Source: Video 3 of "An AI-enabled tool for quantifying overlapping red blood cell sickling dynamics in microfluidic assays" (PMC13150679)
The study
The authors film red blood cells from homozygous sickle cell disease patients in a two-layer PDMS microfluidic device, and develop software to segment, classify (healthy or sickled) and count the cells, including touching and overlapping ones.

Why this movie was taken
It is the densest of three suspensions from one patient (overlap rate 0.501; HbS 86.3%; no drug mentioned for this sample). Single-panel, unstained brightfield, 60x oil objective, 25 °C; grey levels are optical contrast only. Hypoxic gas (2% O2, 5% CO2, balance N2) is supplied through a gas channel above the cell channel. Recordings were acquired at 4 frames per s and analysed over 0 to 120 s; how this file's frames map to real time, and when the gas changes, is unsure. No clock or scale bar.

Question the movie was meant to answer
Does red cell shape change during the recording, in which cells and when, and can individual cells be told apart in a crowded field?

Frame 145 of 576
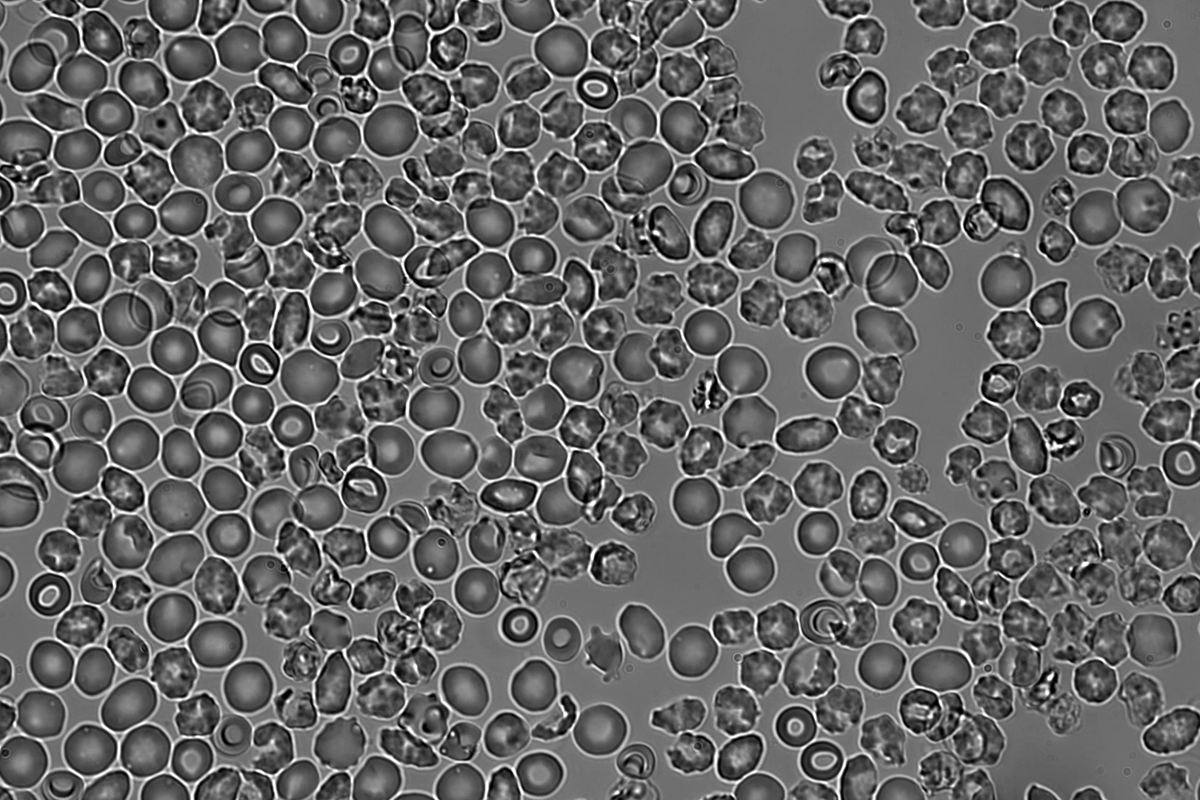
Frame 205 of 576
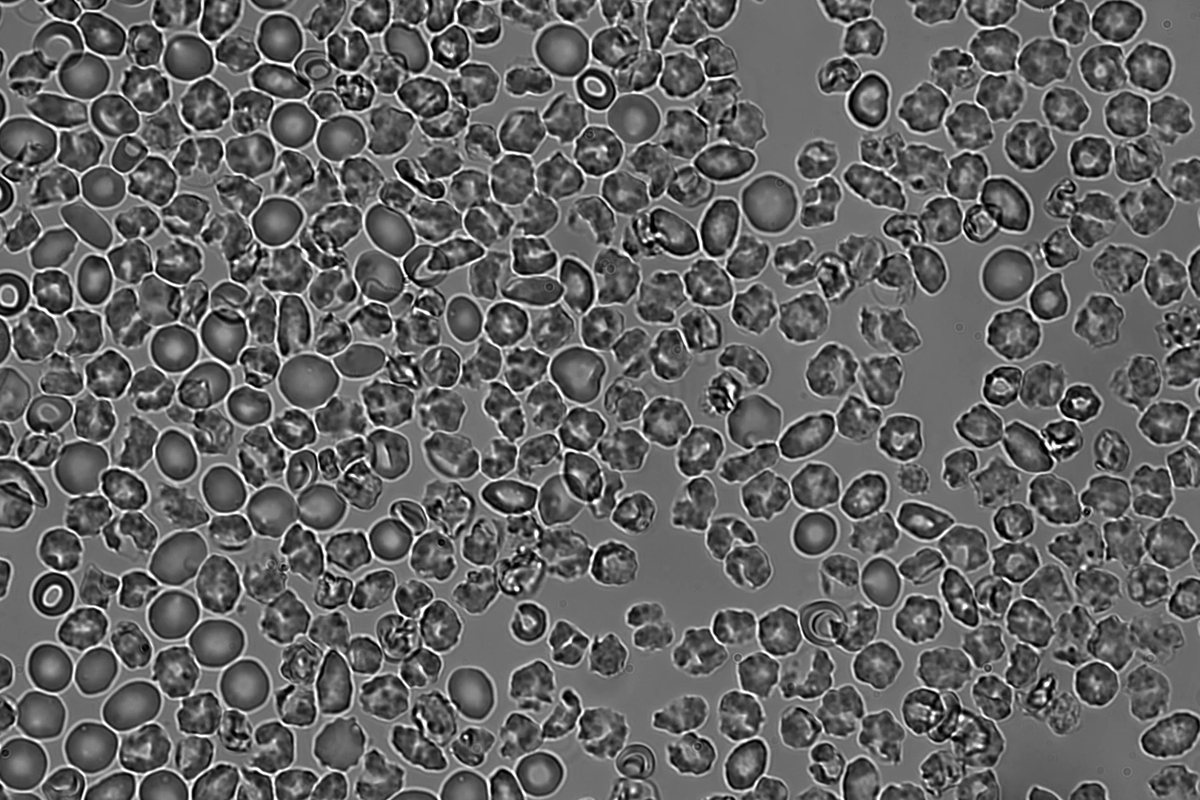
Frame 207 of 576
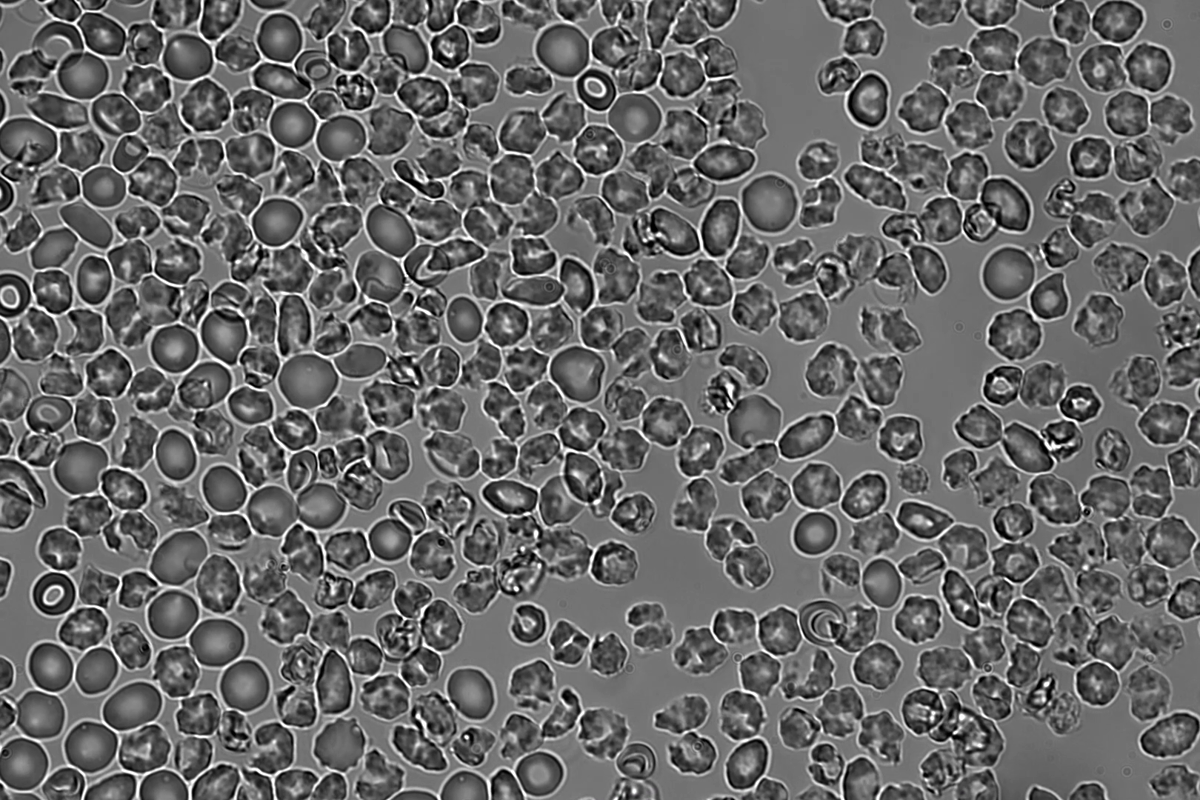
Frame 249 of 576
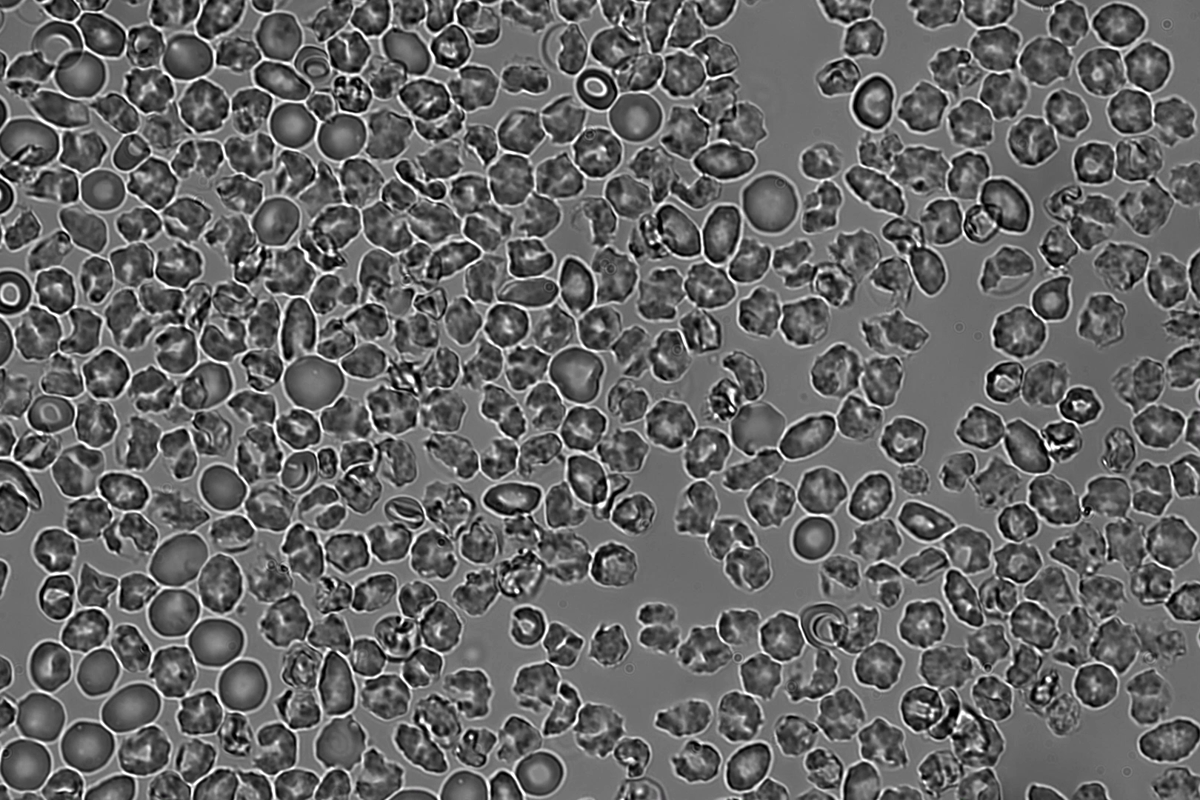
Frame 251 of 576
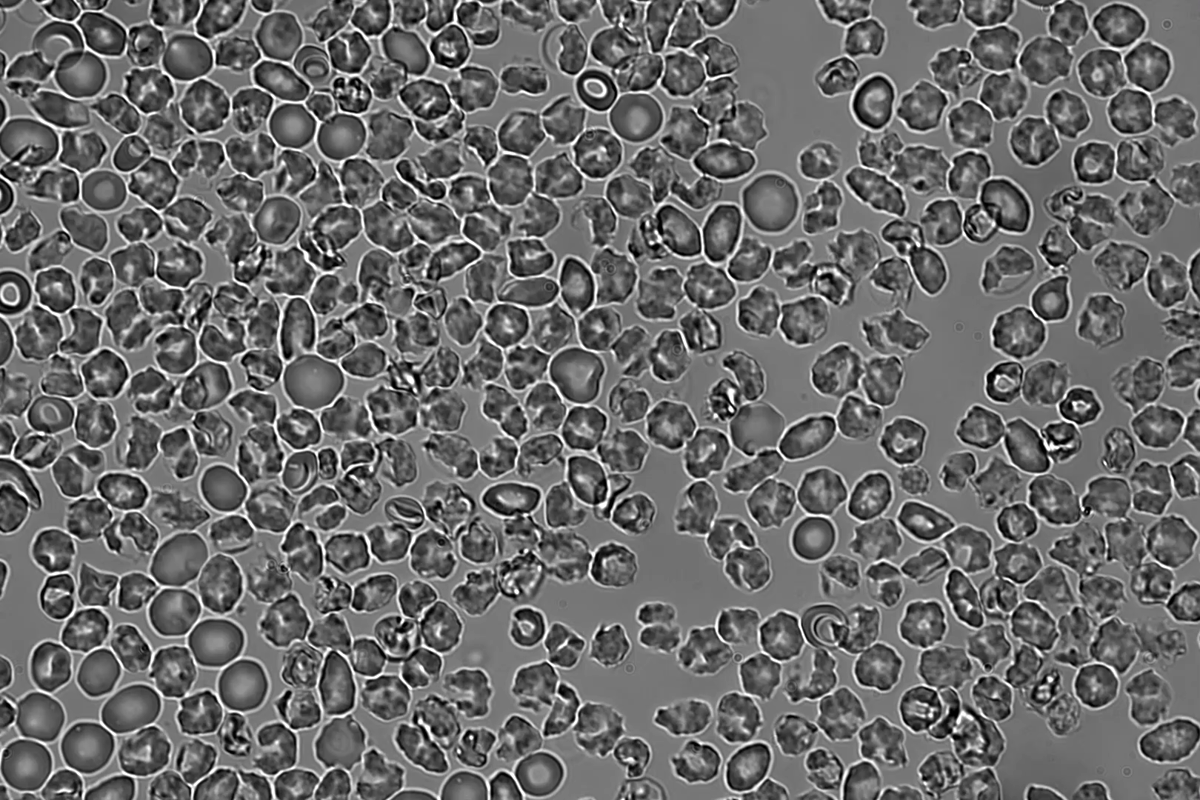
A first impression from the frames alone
First to sickle, last to recover: single cells reverse their order within one neighbourhood. Seen: three of the earliest cells in this region to mottle (by frames 99-115) are still mottled at frame 542, when most neighbours are smooth, and are clear by 558. The large disc that gels only between 312 and 329 is already rounding up at 525 while nearly everything around it is mottled, and the late-gelling disc pair near the top also looks smoother at 525. Earlier tracking (159 cells, rank correlation -0.4 to -0.8 within regions) agrees. Established: nucleation delay falls steeply with HbS concentration, and concentrated haemoglobin needs more oxygen before its polymer melts. Inference: one hidden variable, probably haemoglobin concentration diluted to different degrees by HbF, sets both times. If so, melting time could rank a cell's sickling tendency without the noise of random nucleation. A rival is that early cells simply accumulate more, or more aged, polymer before oxygen returns.

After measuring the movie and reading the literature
First cells to sickle are last to recover
In one crowded sample from one sickle cell patient, red cells that deformed earliest when oxygen fell tended to be the last of their neighbours to round up when oxygen returned (215 of 265 close pairs); why is not yet tested.

When oxygen falls, red cells from a patient with sickle cell disease fill with haemoglobin polymer and turn lumpy; when oxygen returns they become smooth. The first reader noticed that early cells in one neighbourhood seemed to be late recoverers. What causes this could not be tested: that needs repeated cycles on the same cells. The pattern itself is confirmed in this movie.

Of 265 close pairs with clearly different onsets, 215 reverse their order, 39 keep it and 11 tie. The 229 cells were each timed against their own resting image; they are the separable, mostly rounded cells, about half of those the paper counts. Pooled, the two times hardly relate (-0.12), because whole regions run early or late together: block medians correlate positively (+0.54). With position removed the correlation is -0.69, negative in six of six strips, and well outside shuffles within blocks. Its size is not fixed: it falls to about -0.4 when a stricter threshold defines the change. Three discs that look lumpy at frame 542 among smooth neighbours have probable tracks that start at 99-103 and clear at 550-553, about 10 frames (2-3 s) behind their neighbours.

Uneven oxygen supply would make late-losing cells late-gaining. It fits the regional trend and has the wrong sign for the local reversal. A lasting property of each cell fits: the cell with the highest oxygen threshold crosses first going down and last coming up. Concentration, HbF and oxygen affinity are all candidates. Evidence for concentration in particular is thin: darker cells sickle somewhat earlier, but darkness barely predicts recovery and size does not.

The main rival is that early cells were simply sickled for longer. The trend is not flatter among the earliest cells, and recovery width does not follow onset; both lean towards a threshold, but the slope intervals overlap and do not decide it.

Repetition is limited. In the medium-density sample 22 of 25 close pairs reverse, yet the correlation is weaker (-0.29 to -0.47) and vanishes at the strict threshold. The sparse sample does not show it clearly; recovery there spans about six frames. The second patient's movies show no reoxygenation in the frames viewed. So this is one patient, one strong movie.

The paper stops at 120 s and plots sickled fractions. The nearest assay opened, PMC11008125, reported no significant difference in unsickling between two example cells. The cell-by-cell pairing was not found in a search limited to open papers.

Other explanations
1. Time spent sickled (more or older polymer): same sign, not excluded, about 0.28. Weakly against: slope is not flatter among the earliest quartile (-0.14, interval -0.22 to -0.03) than the last (-0.05, -0.07 to -0.03), but the intervals overlap and the two middle quartiles include zero or nearly so. Video 2 shows the effect with little dwell variation (376-456 frames), but weakly.
2. Oxygen transport (gas channel, crowding, neighbours as oxygen store): fits the between-block trend (+0.54) but has the wrong sign for the local reversal. About 0.04.
3. Scoring artefact (amplitude, threshold, tracking, overlap): size varies with threshold (-0.4 to -0.7) and amplitude correlates with onset, but the sign holds under every control in the main movie, the two references are separate, and examples are visible by eye. About 0.04.
4. Oxygen-affinity differences between cells: same prediction as concentration; counted inside the best explanation.
5. Slow mechanical relaxation of dense or stiff membranes: recovery width does not correlate with onset (rho 0.03, p = 0.67), which argues against it, though the width is only a median 7 frames and coarse. About 0.04.

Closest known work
Nearest: PMC11008125 (opened, keyword passages only), the same type of assay: 120 s sickling then 30 s unsickling with single-cell profiles. Same: cells differ in onset, recovery is faster. Differs: comparing two example cells, it reports no significant difference in unsickling, which is against a general effect or reflects faster oxygen return; no onset-recovery correlation in the passages read. What is left as new: pairing both times in 229 cells and finding local reversal hidden by a regional trend.
PMC5367819 (opened, passages): model with separate sickling (8.7-23.6 s) and unsickling (10-15 s) delays; cites Du et al. that unsickling takes under 20 s and did not differ between patient groups; states delay depends steeply on HbS concentration. No per-cell pairing in passages read.
PMC8027356 (not opened; search abstract): bulk de- and reoxygenation ektacytometry.
Du et al. 2015 and Mozzarelli et al. 1987: met as citations, not opened; possible precedents.

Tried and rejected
Fine-texture standard deviation as mottling index: bright rim leaked in and illumination changed it, so replaced by correlation with each cell's rest image. Whole-frame registration: fixed pattern noise pulled it to near zero for frames 6 against 571, so cells were tracked locally. Area as predictor of recovery: none. Recovery width as carrier: none (0.03). Darkness x area as a haemoglobin-mass stand-in: weak (-0.12). Uncorrected pooled correlation: weak because the spatial gradient masks the effect. Strict 70% threshold: halves the effect in the main movie and removes it in Video 2. Runs failed or timed out; a check finished only the two smaller movies.

